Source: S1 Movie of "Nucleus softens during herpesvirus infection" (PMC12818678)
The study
The authors use atomic force microscopy (AFM), other imaging methods and computational modelling to ask whether and how herpes simplex virus type 1 (HSV-1) infection changes the mechanics of the host cell nucleus.

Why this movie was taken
It illustrates the AFM method. A title card reads "HSV infected cell - 4 hpi" (hours post infection). Left: brightfield view of a living infected Vero cell (monkey kidney) under the AFM cantilever, which carries a 6.62 µm spherical probe positioned over the nuclear region. For AFM, infected cells were identified by fluorescence of the viral protein ICP4-EYFP, a channel separate from brightfield. Right: force curves from four numbered measurements, plotting vertical deflection (force) against head height in µm; extension (probe moving down) is blue, retraction (moving up) cyan, arrows mark contact points, and a vertical red line shows progress of the measurement. Methods: 1 µm/s, 2 nN relative setpoint, 37 °C. No scale bar or playback speed is given.

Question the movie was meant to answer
How does the deflection change with head height as the probe is pressed onto the cell and withdrawn, and how do repeated measurements compare?

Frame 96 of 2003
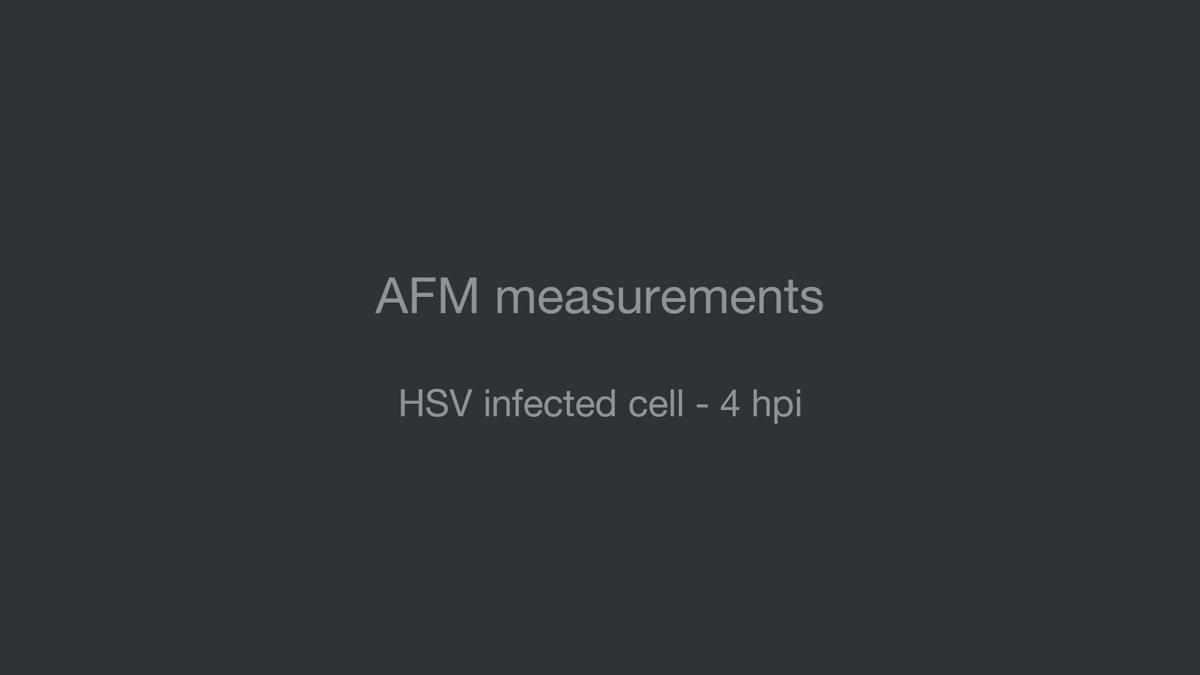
The system is a living Vero cell four hours into HSV-1 infection, and the experiment will press on it from above to ask how stiff its nuclear region is. A nucleus normally resists such a load through the lamina beneath its envelope and through its chromatin, while the actin cortex, the cytoplasm and the cytoskeletal links to the envelope add their share. A micrometre-sized bead over the nucleus therefore feels all these layers in series, not the nucleus alone.

HSV-1 replicates its DNA inside that nucleus. In other work, the immediate-early protein ICP4 switches on later viral genes and gathers at viral genomes, and replication compartments then grow and push host chromatin toward the periphery; the lamina is locally loosened as capsids leave. At 4 hpi the cell is probably in early to middle infection, with compartments forming and large-scale egress still ahead. Those changes could soften or stiffen the nucleus, so its mechanics must be measured.

As the probe descends, force should rise from contact onward; a gap between extension and retraction would indicate viscous loss, and adhesion could pull on the probe during withdrawal. So far only the title card, "HSV infected cell - 4 hpi", is shown, so the cell's actual state and response remain unseen.

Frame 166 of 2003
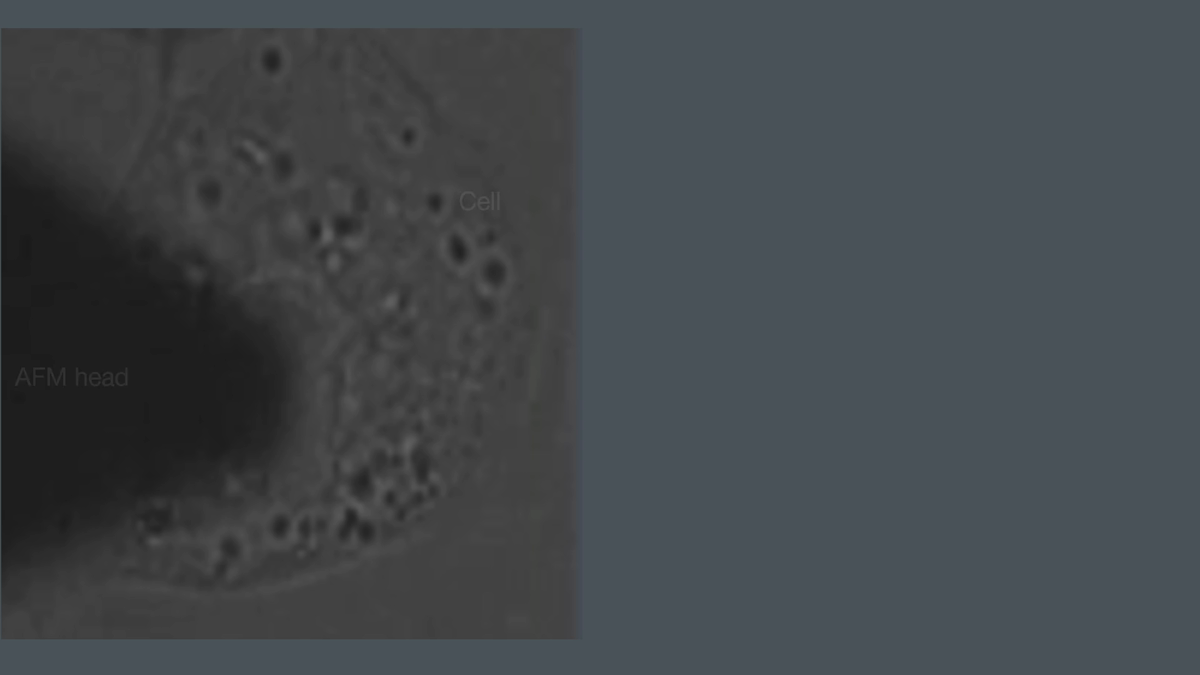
The infected Vero cell is still spread and attached, with a thin, smooth-edged margin beyond its granular interior. In other work, HSV-1 eventually makes cells round up as the cytoskeleton and adhesions are remodelled; this cell shows no such collapse, which fits 4 hpi. Its shape cannot prove infection, though, because ICP4-EYFP is not shown here.

Dense granules, probably lipid droplets, lysosomes or other vesicles that refract light, crowd the cytoplasm around a smoother, granule-poor zone at the tip of the cantilever. A faint curved boundary there is probably part of the nuclear edge, since the nucleus excludes these organelles. The cantilever hides the rest, so neither viral compartments nor displaced chromatin can be assessed.

The brightfield picture is a held still while the labels are shown, so fixed granules and a fixed margin say nothing about indentation, recoil or vesicle traffic. No force curve has appeared, so loading of the cell is not yet documented and its stiffness remains unknown.

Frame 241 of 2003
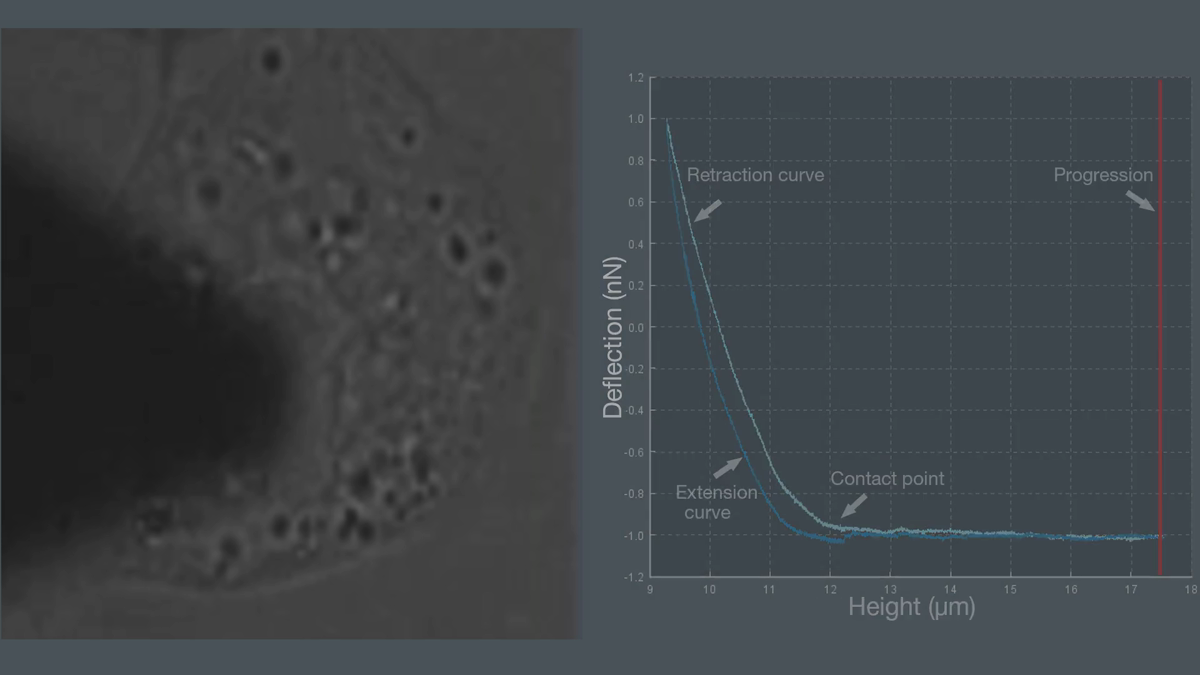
The cell's mechanical response now appears as a complete recorded curve, while the progress line stays at the start, near 17.5 µm. The brightfield is still a held picture, so it shows neither load nor rest.

On the upper trace, force is nearly flat until the bead meets the cell near 12 µm, then steepens from about −1 to +1 nN, matching the 2 nN relative setpoint. The cell yields gradually because the bead's contact area grows and deeper layers, probably including the nucleus, take up load; side-view AFM in other cells ties a steepening of the force to the onset of nuclear deformation (PMC5784156). Head travel after contact is about 2.7 µm; true indentation is less, since the cantilever also bends.

The loop between the two traces suggests viscous loss as cytoplasm and cytoskeleton rearrange. However, the trace labelled retraction lies higher, whereas in a viscoelastic body the approach force lies above the retraction force (PMC7413555). The contact arrow also points at this upper trace; the one labelled extension rises only near 11.4 µm. It dips below baseline and snaps back near 12.2 µm, like weak membrane adhesion releasing on withdrawal. The labels are therefore probably swapped, although drift could contribute.

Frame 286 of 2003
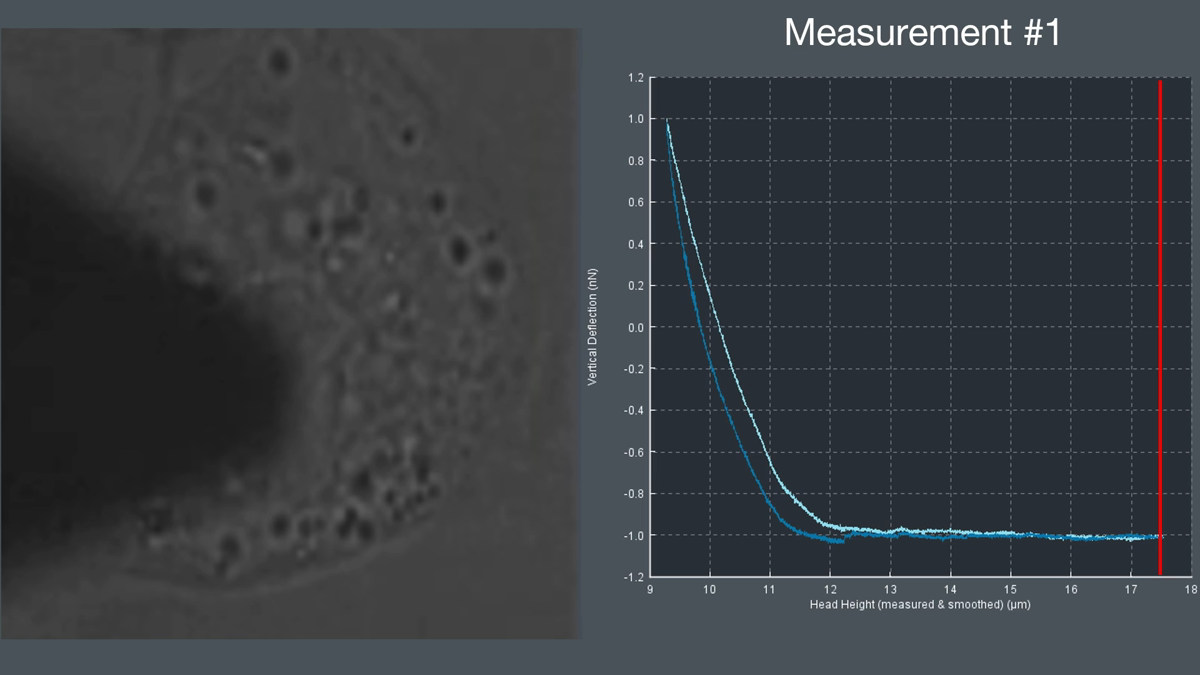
The cell is being approached for its first titled measurement, and it is not yet under load. The brightfield picture has started to run: the cantilever's outline is becoming sharper while the cell's own sharpness does not change, so the probe is probably already descending toward the focal plane. The progress line still sits at 17.5 µm, about 5.5 µm above the contact region, so it should not be read as a live gauge of probe height. The curve matches the annotated example, so it is the same measurement, not a repeat, and says nothing yet about whether the cell recovers between presses.

The outermost upper granule moves back and forth by up to about half its width, and several granules near the cantilever tip shift slightly or change contrast, while the marginal granules and cell edge keep their places. With no shared outward movement, this is probably ordinary motor-driven or diffusive motion in living cytoplasm.

The motion appears abruptly because a held picture gives way to a running one. Movement like this sets the background against which displacement by the bead must be judged.

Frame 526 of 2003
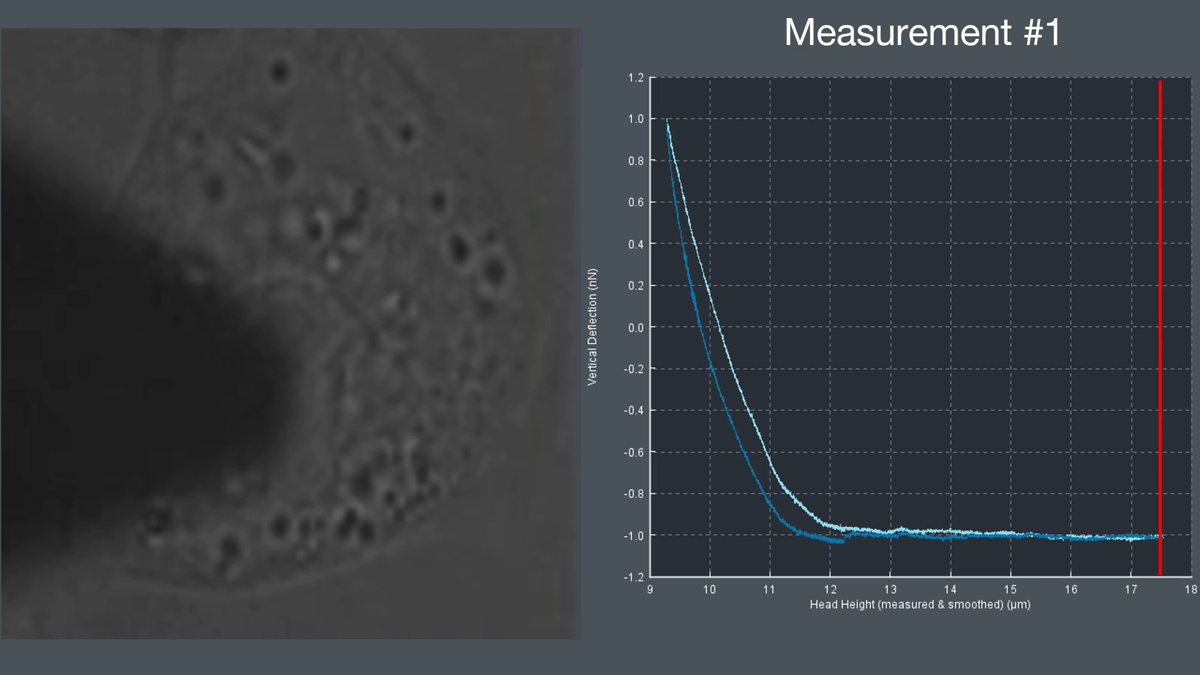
The infected cell is pressed and released for the first time, and its interior spreads sideways and springs back. From about frame 350 the cytoplasm beside the cantilever moves outward, peaks near frame 415 and returns by about frame 480. The lower cluster and the probable nuclear border beside the tip shift by about a quarter of a large granule's width; the marginal pair moves less than half as far, and the nearby cell rim bulges outward too. The directions fan away from the probe, so this is not image drift. The bead is probably squeezing nearly incompressible cytoplasm and nucleus sideways, with the push fading with distance.

The cantilever's outline is sharpest at the same moment, which fits the probe at its lowest point. The progress line turns there as well, near 9.3 µm, but it stays parked until about frame 369, when the cell is already moving. It is therefore a smoothed pointer, reliable for the turning point but not for speed or the time of contact.

More than 90% of the displacement is gone by the end, and both traces rejoin the −1 nN baseline at 17.5 µm, with no long membrane tether still pulling. The visible cytoplasm is thus largely elastic on this timescale, although small residual softening could be hidden. The outermost granule keeps wandering independently, as vesicle traffic would.

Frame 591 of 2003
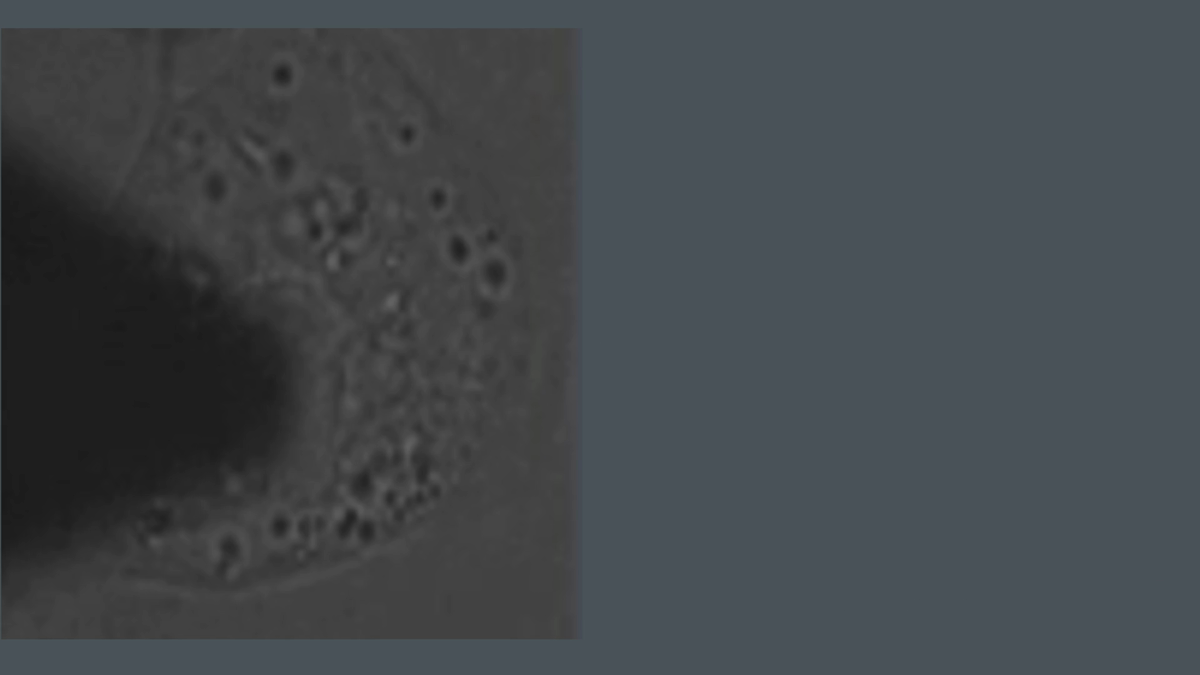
The infected cell is released and back at rest. The cantilever's outline is blurring again while the cell stays sharp, so the probe is rising away, even though the progress line is parked at 17.5 µm throughout and the first curve is then cleared.

The cytoplasm beside the probe, the lower cluster and the marginal pair stay at the positions they had before the press, to within a few per cent of the earlier push. The brightfield runs on without a break as the curve disappears, so this is real rest time after the press. The outermost upper granule wavers around its position and the upper cluster beside the probable nucleus changes contrast, each on its own timing; vesicles moving sideways or through the focal plane are the likely cause.

The smooth, granule-poor zone and its curved border lie at the cantilever tip as before, so the probable nucleus shows no lasting sideways shift. The cell remains spread and attached after one 2 nN press, with no visible blebbing or retraction. Whether its stiffness has also recovered needs the next curve.

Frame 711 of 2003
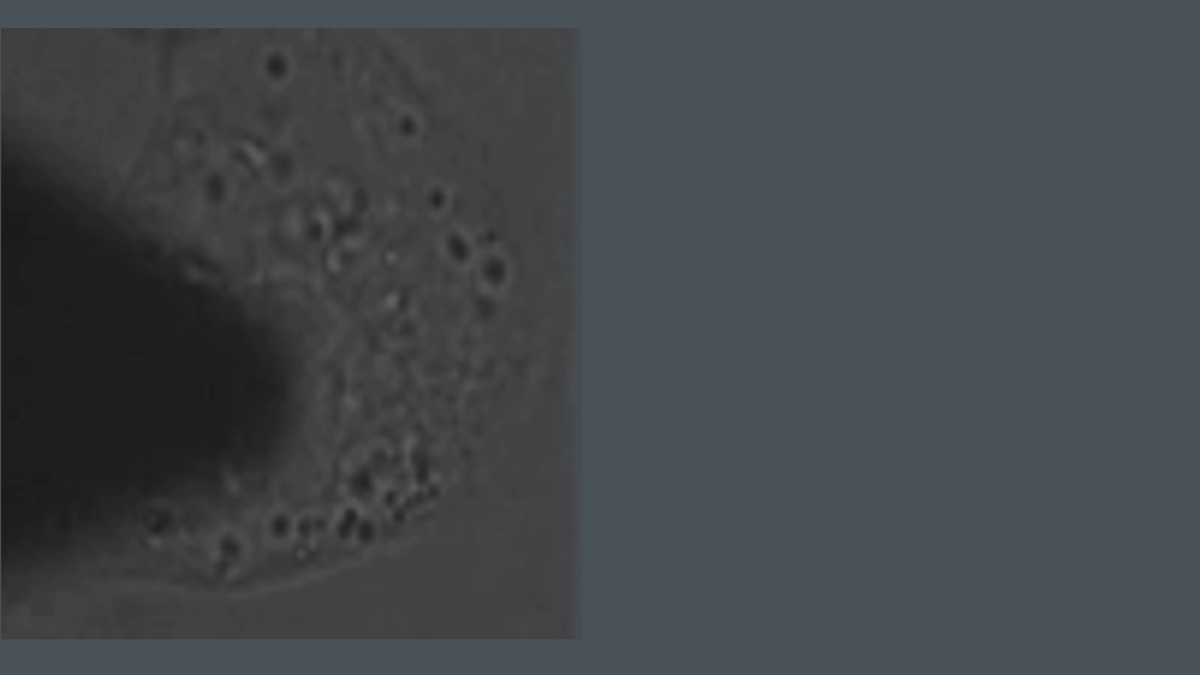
The unloaded infected cell keeps moving vesicles through its cytoplasm while staying spread and attached. The cantilever drops farthest out of focus in this interval, so the probe is at the top of its travel and nothing is pressing on the cell, although no curve is displayed to say so. Two granules in the upper cytoplasm drift a short way outward, one early in the interval and the other mainly near the end, while the larger granules near the outer margin and the lower cluster barely move. Such independent timing fits motor-driven or diffusive traffic, and differs from the shared outward push seen under the bead.

The upper cluster also changes contrast, and the curved border of the probable nucleus becomes fainter toward the end. Without load these cannot be indentation; vesicles crossing the focal plane and the cantilever's spreading shadow over the border are likelier.

This stretch therefore gives the baseline of a living, active cytoplasm after the first press, with no visible blebbing or retraction.

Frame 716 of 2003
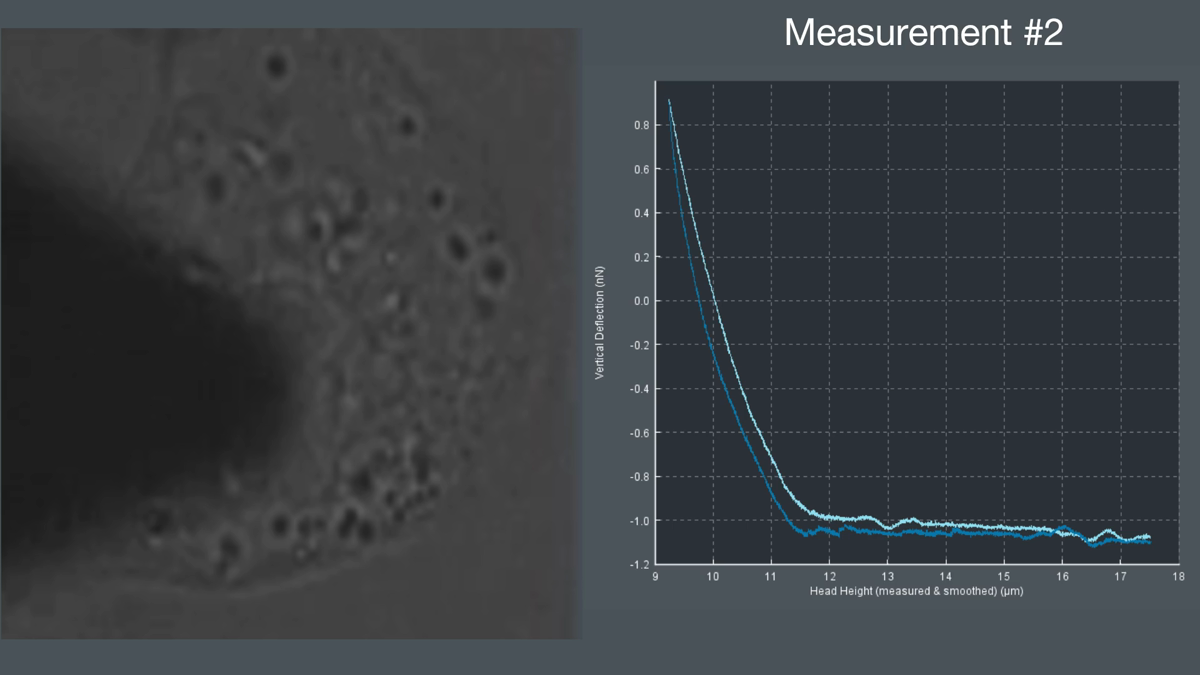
The infected cell's second recorded response resembles its first, so the earlier press left no obvious mechanical damage. Force again rises gradually from about −1.05 to +0.9 nN, close to the programmed 2 nN load, so the matching peak is not evidence of recovery. The useful comparison is travel: the upper trace leaves baseline near 11.8 µm and peaks near 9.25 µm, about 2.5 µm against roughly 2.7 µm before. Most of that difference lies in the weak foot of the curve, where contact is hard to place; between 0.5 and 1.5 nN above baseline both presses need about 1.1 µm. There is thus no convincing stiffening and no marked softening.

The traces differ by about 0.25 nN at 10 µm but only about 0.05 nN across much of the baseline, so drift alone is an unlikely cause; cytoplasm and cytoskeleton probably dissipate energy as they deform. The trace labelled retraction is again higher, which strengthens the suspicion of swapped labels. No clear adhesion dip stands out from the baseline ripple.

The whole curve is drawn while the cantilever is still far out of focus, so the cell is not under load now. The picture is also briefly held here, so the still granules carry no information.

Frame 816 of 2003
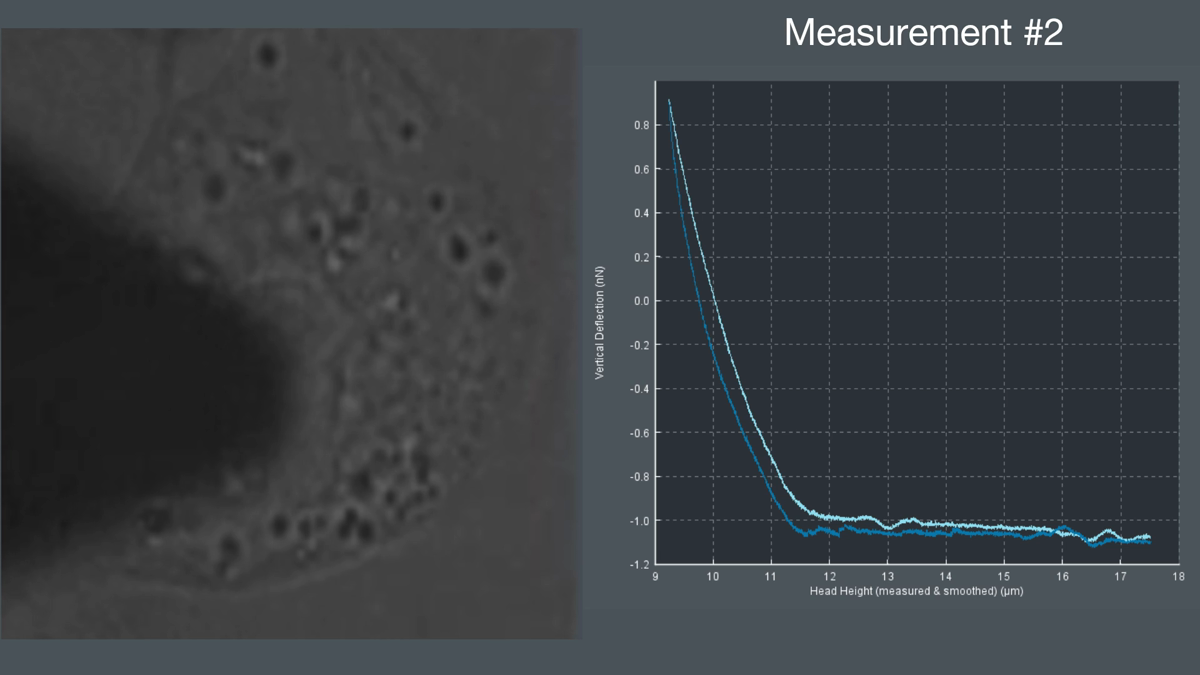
The infected cell is still unloaded while the probe comes back toward it. The cantilever's outline sharpens steadily as the cell's own sharpness stays constant, so the probe is descending, but the cytoplasm beside it has not begun to spread. The second force curve is unchanged and has no progress line, so the brightfield alone shows this approach.

Vesicle traffic continues meanwhile. The outermost upper granule drifts outward by about half its width, and one in the upper cluster becomes darker, but the lower cluster and the large granules near the margin hold position. Such independent changes fit local motor-driven or diffusive movement, partly through the focal plane, and not a push from the bead, which moves neighbours outward together.

The faint curved border of the probable nucleus varies in clarity but is still in the same place, so its earlier fading is weak evidence for nuclear movement. Fine lines in the thin upper region look slightly clearer; they could be membrane folds or actin bundles. The cell remains spread, with no visible blebbing or retraction.

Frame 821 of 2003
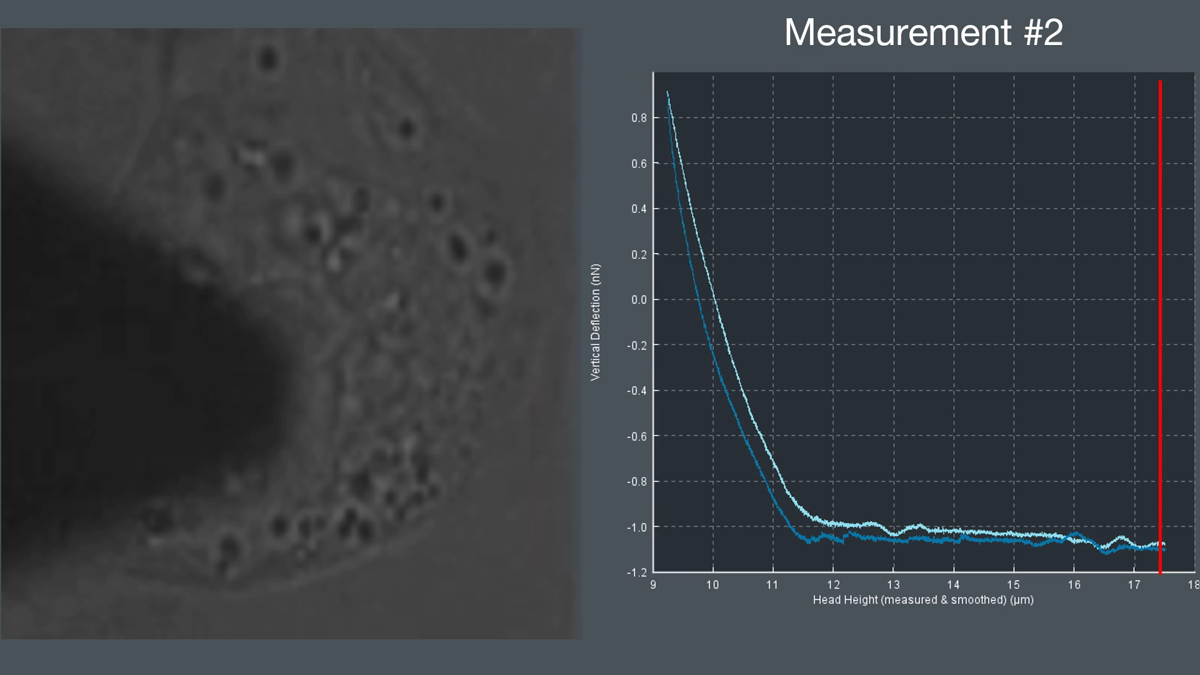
The infected cell is about to be pressed a second time and still carries no load: the lower cluster, the marginal pair and the cytoplasm beside the probe are at their resting positions. The progress line has appeared just below 17.5 µm, but the cantilever is already much sharper than in its raised position, so the real probe is well into its descent and nearer the cell than the line implies. The curve is only redrawn at a new scale, so it adds no new mechanical data.

The granules and margin carry over without a break, so the granule drift just before this point happened in an unpressed cell, which supports ordinary vesicle traffic as its cause.

Ripples of about 0.05 nN already appear at 16 to 17 µm, too far above the cell to come from compressing it. They are probably instrument or fluid noise, and adhesion signals of similar size near contact, including the small dip in the first curve, should be read cautiously.

